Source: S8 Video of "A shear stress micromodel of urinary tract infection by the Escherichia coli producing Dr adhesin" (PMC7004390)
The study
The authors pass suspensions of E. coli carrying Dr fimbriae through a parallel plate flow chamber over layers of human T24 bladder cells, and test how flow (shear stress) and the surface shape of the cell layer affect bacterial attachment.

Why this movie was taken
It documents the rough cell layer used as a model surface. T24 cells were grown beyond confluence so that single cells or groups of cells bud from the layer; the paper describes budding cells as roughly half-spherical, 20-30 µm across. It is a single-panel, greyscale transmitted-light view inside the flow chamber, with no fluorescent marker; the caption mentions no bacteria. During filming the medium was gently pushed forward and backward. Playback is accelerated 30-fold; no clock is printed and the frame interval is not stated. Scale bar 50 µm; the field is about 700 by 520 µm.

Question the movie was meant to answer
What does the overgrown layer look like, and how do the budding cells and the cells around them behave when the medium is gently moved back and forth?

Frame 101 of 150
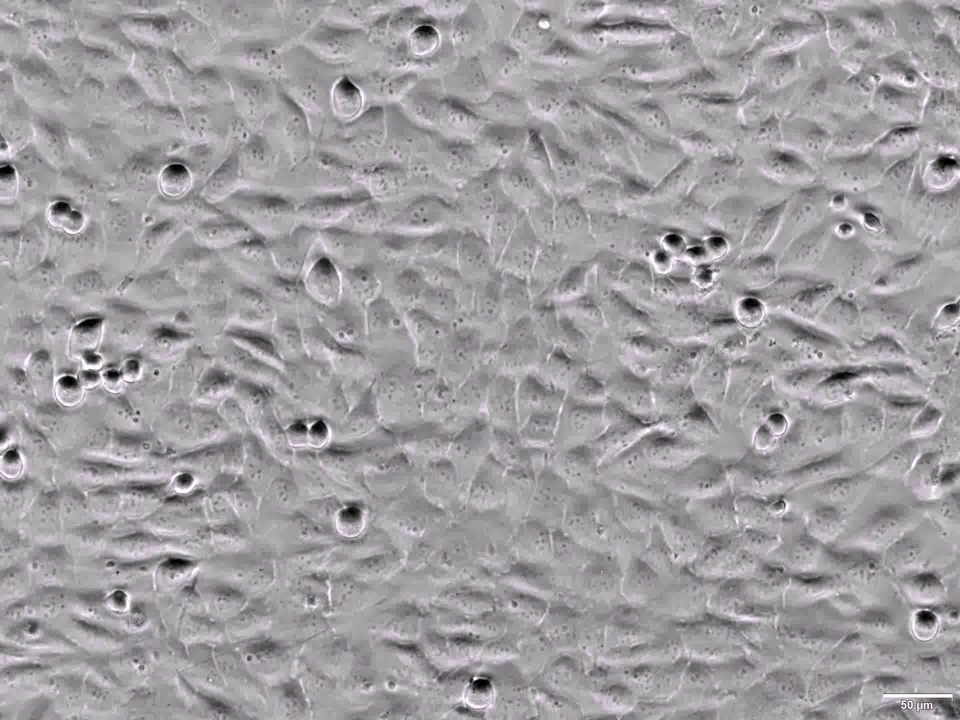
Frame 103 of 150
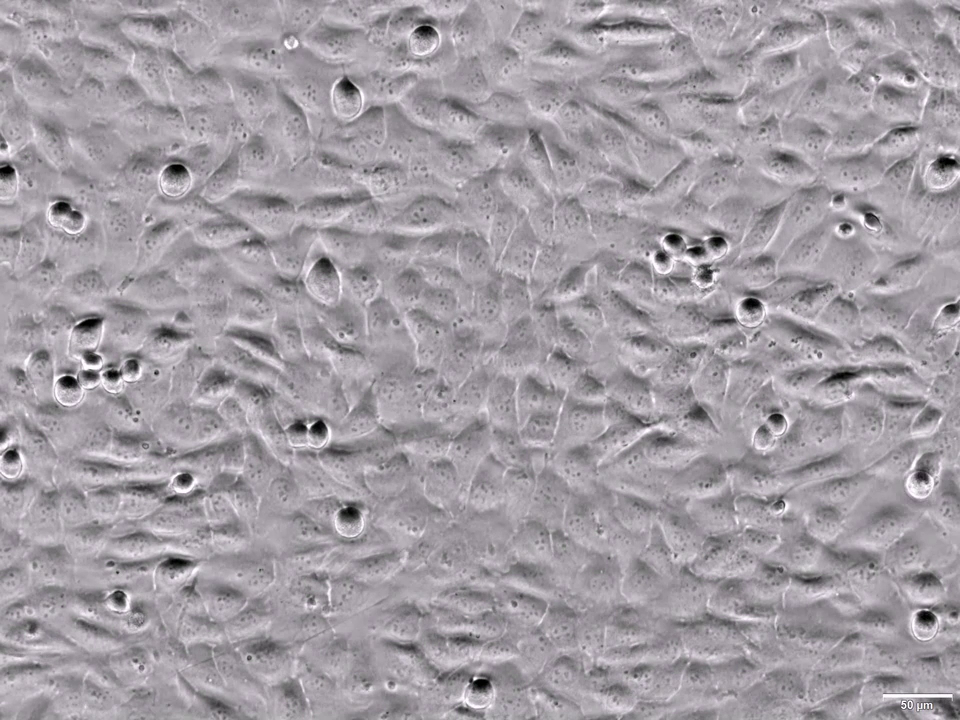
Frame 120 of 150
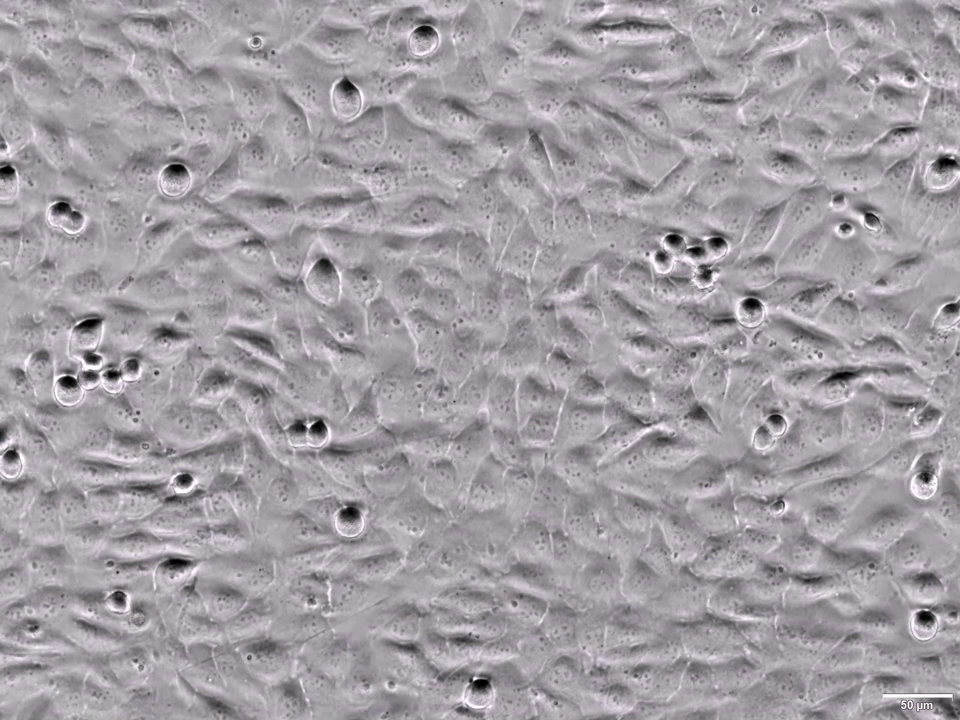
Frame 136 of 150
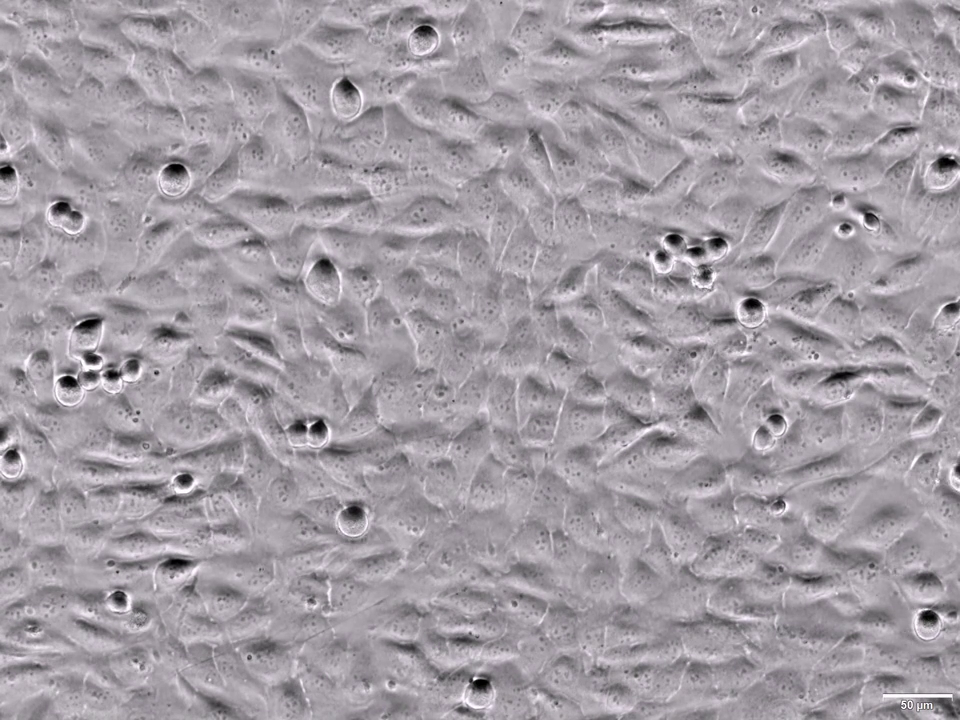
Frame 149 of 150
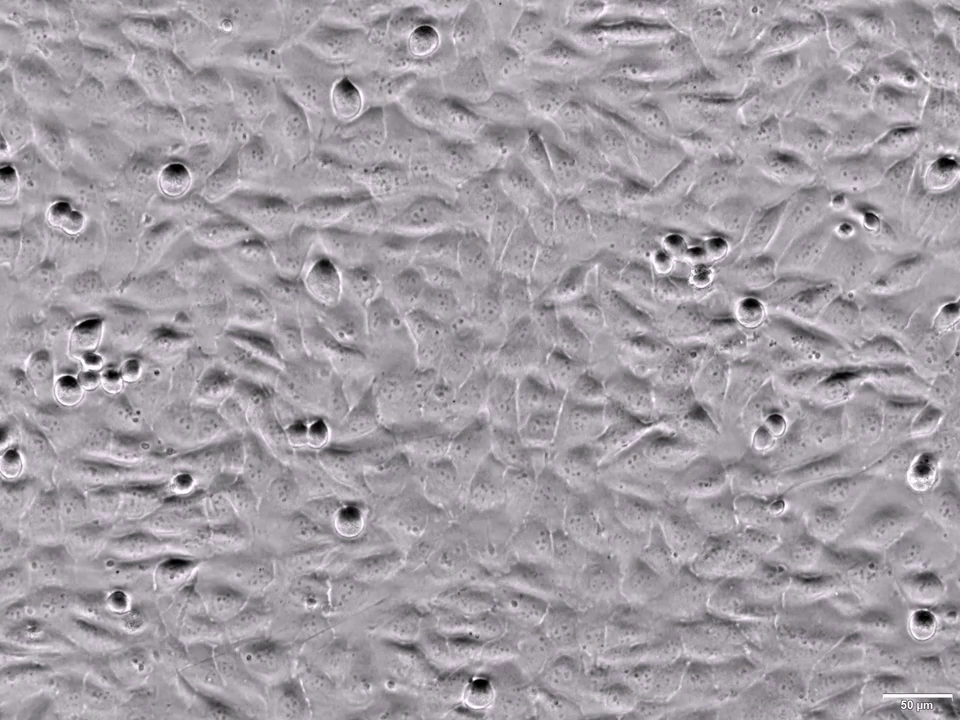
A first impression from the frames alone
A rounded cell survives excursions longer than its own diameter and returns to the same neighbour. The cell is thrown about 16 µm one way and 13 µm the other (101-103), then nearly 30 µm out three times (136-142), and each time returns to the same neighbour. A half-spherical bud with a broad base should shear or detach, not travel this far. Inference: it hangs on a narrow, extensible tether, such as a drawn membrane strand, a retraction-fibre bundle or an incomplete cytokinetic bridge. Such cells would be moving bacterial targets and could be released to seed elsewhere. Reversed flow may contribute to the returns.

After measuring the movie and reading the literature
Rounded bladder cell swings out and returns
In one film, one of 20 rounded bladder cancer cells was pushed up to 1.5 cell widths by moving fluid and came back to the same neighbour, which suggests, but does not prove, a stretchable attachment too thin to see.

The mechanism comes first because it is the weak part: no strand is seen between this cell and its neighbour in 12 enhanced frames, and the tests that would settle it (one-directional flow, a membrane label, cutting) cannot be run on this film.

What is seen is the motion of one cell. It is round, about 20 µm across, beside a flat neighbour at the right edge. It jiggles for 100 frames, is thrown about 15 µm each way at 101-102, and stands 27-30 µm out at 136, 138 and 142. The first reader's distances hold. 'Each time returns' does not: only one of the three late peaks is followed directly by a full return, at 143. It regains its x position after both disturbances, but its y position shifts by 4-5 µm at 93 and again at 136.

The motion is not shared. Of 20 tracked rounded features, this is the only one to travel; the other 19 range over at most 6.8 px and the layer drifts by at most 0.3 px. Two of those 19 lean 1.8-4.1 px in the three late peak frames, so they mark rightward flow pulses. They do not mark 102, and 101 only weakly in one, so this supports three of five outward positions.

Is the cell simply carried? A loose particle offers a partial test. It ends 230 µm from where it appeared, whereas the cell is home. In 3 of 8 testable steps the two move in opposite directions, and in a fourth the cell returns 38 px while the particle moves 7. But in 5 of 8 the direction is shared, and once the steps are identical. The particle lies far across the field and flow between frames is unseen. Carriage is less likely than restraint, not excluded. Recovery is also incomplete at 139-141, when the reference cells are at rest, so a slow link or reversed flow is needed.

I infer a compliant attachment (about 65%); a thin strand is less certain, and its identity is untested.

The paper mentions 'slight movement' of buds, and Figs 6, 7 and S5 show no leashed state. The S11 control cell stays within about two diameters for 18 frames, then disappears; it never returns, so it is compatible, not a repeat. Trypanosoma on nanotubules already shows drag and return under flow, with the tether imaged. What remains new is one bladder cell. Bacterial targeting or seeding by such cells is untested: no bacteria are described in this film.

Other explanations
1. Loose cell carried by reversing flow (about 15%). For: 5 of 8 steps share direction with the particle, one is identical, and the particle is only 28 px off between 135 and 143. Against: 3 of 8 steps oppose; the particle ends 230 µm away while the target is home. Flow between frames is unseen and the particle is far across the field, so not excluded.
2. Loose cell that re-sticks at the same spot (about 12%). For: rest y and internal texture change after the large events. Against: it regains the same x after both disturbances.
3. Broad soft base or bending stalk (about 7%). Against: displacement 1.5 diameters with the footprint uncovered. A stalk out of focus is not excluded.
4. Stage, focus or compression artefact (about 1%). Blocks mark 101 and 140-142, but 17 of 19 other cells move at most 1.5 px in those key frames apart from D at 143 (1.6 px).
Modifier, not rival: reversed flow helps the return (about 50%). The full return at 143 comes when the reference cells are slightly negative (-0.1 to -0.4 px).

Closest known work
Nearest, opened (passages): PMC10032539. Trypanosoma cruzi in a parallel plate chamber is dragged by flow, held by nanotubules about 40 nm wide, and returns near its original position when flow stops. Same: drag, displacement, return. Left as new: only the setting, one human bladder cell on its own layer; there the tether was imaged and shear calibrated, here neither.
PMC4928115 (search abstract and opened passages): rolling neutrophils with load-bearing tethers 2-30 µm long; steady flow, selectin surface.
PMC10165398 (opened passages): detaching and mitotic HeLa cells leave retraction fibres, a candidate link; no swinging in what I read.
PMC8230032 (not opened, abstract): neutrophil tethers about 20 µm. PMC7614879 (not opened, abstract): mitotic retraction fibres.
PMC7004390 (source, opened).

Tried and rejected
Strand search: negative. Progressive loosening: proxy slopes 14.8, 28.2 and 11.6 px per px over three epochs give no trend and the early proxy is near noise, so no softening is claimed. Flow-speed reading: weak, since step-position (rho 0.49) and step-step (0.47) correlations are alike in 102-135 and absent in 137-149. Frame 129 goes against carriage and simple drag from the particle step: particle +39 px, cell about -10 px. Template positions were biased at the field edge, so ring fits were used. The S11 scale detector caught text, so distances there are in cell diameters by eye. My first report called the reference deflections 1.3-2.8 px; that was a plot in µm, corrected here. Searches 33 and 34 found nothing relevant.

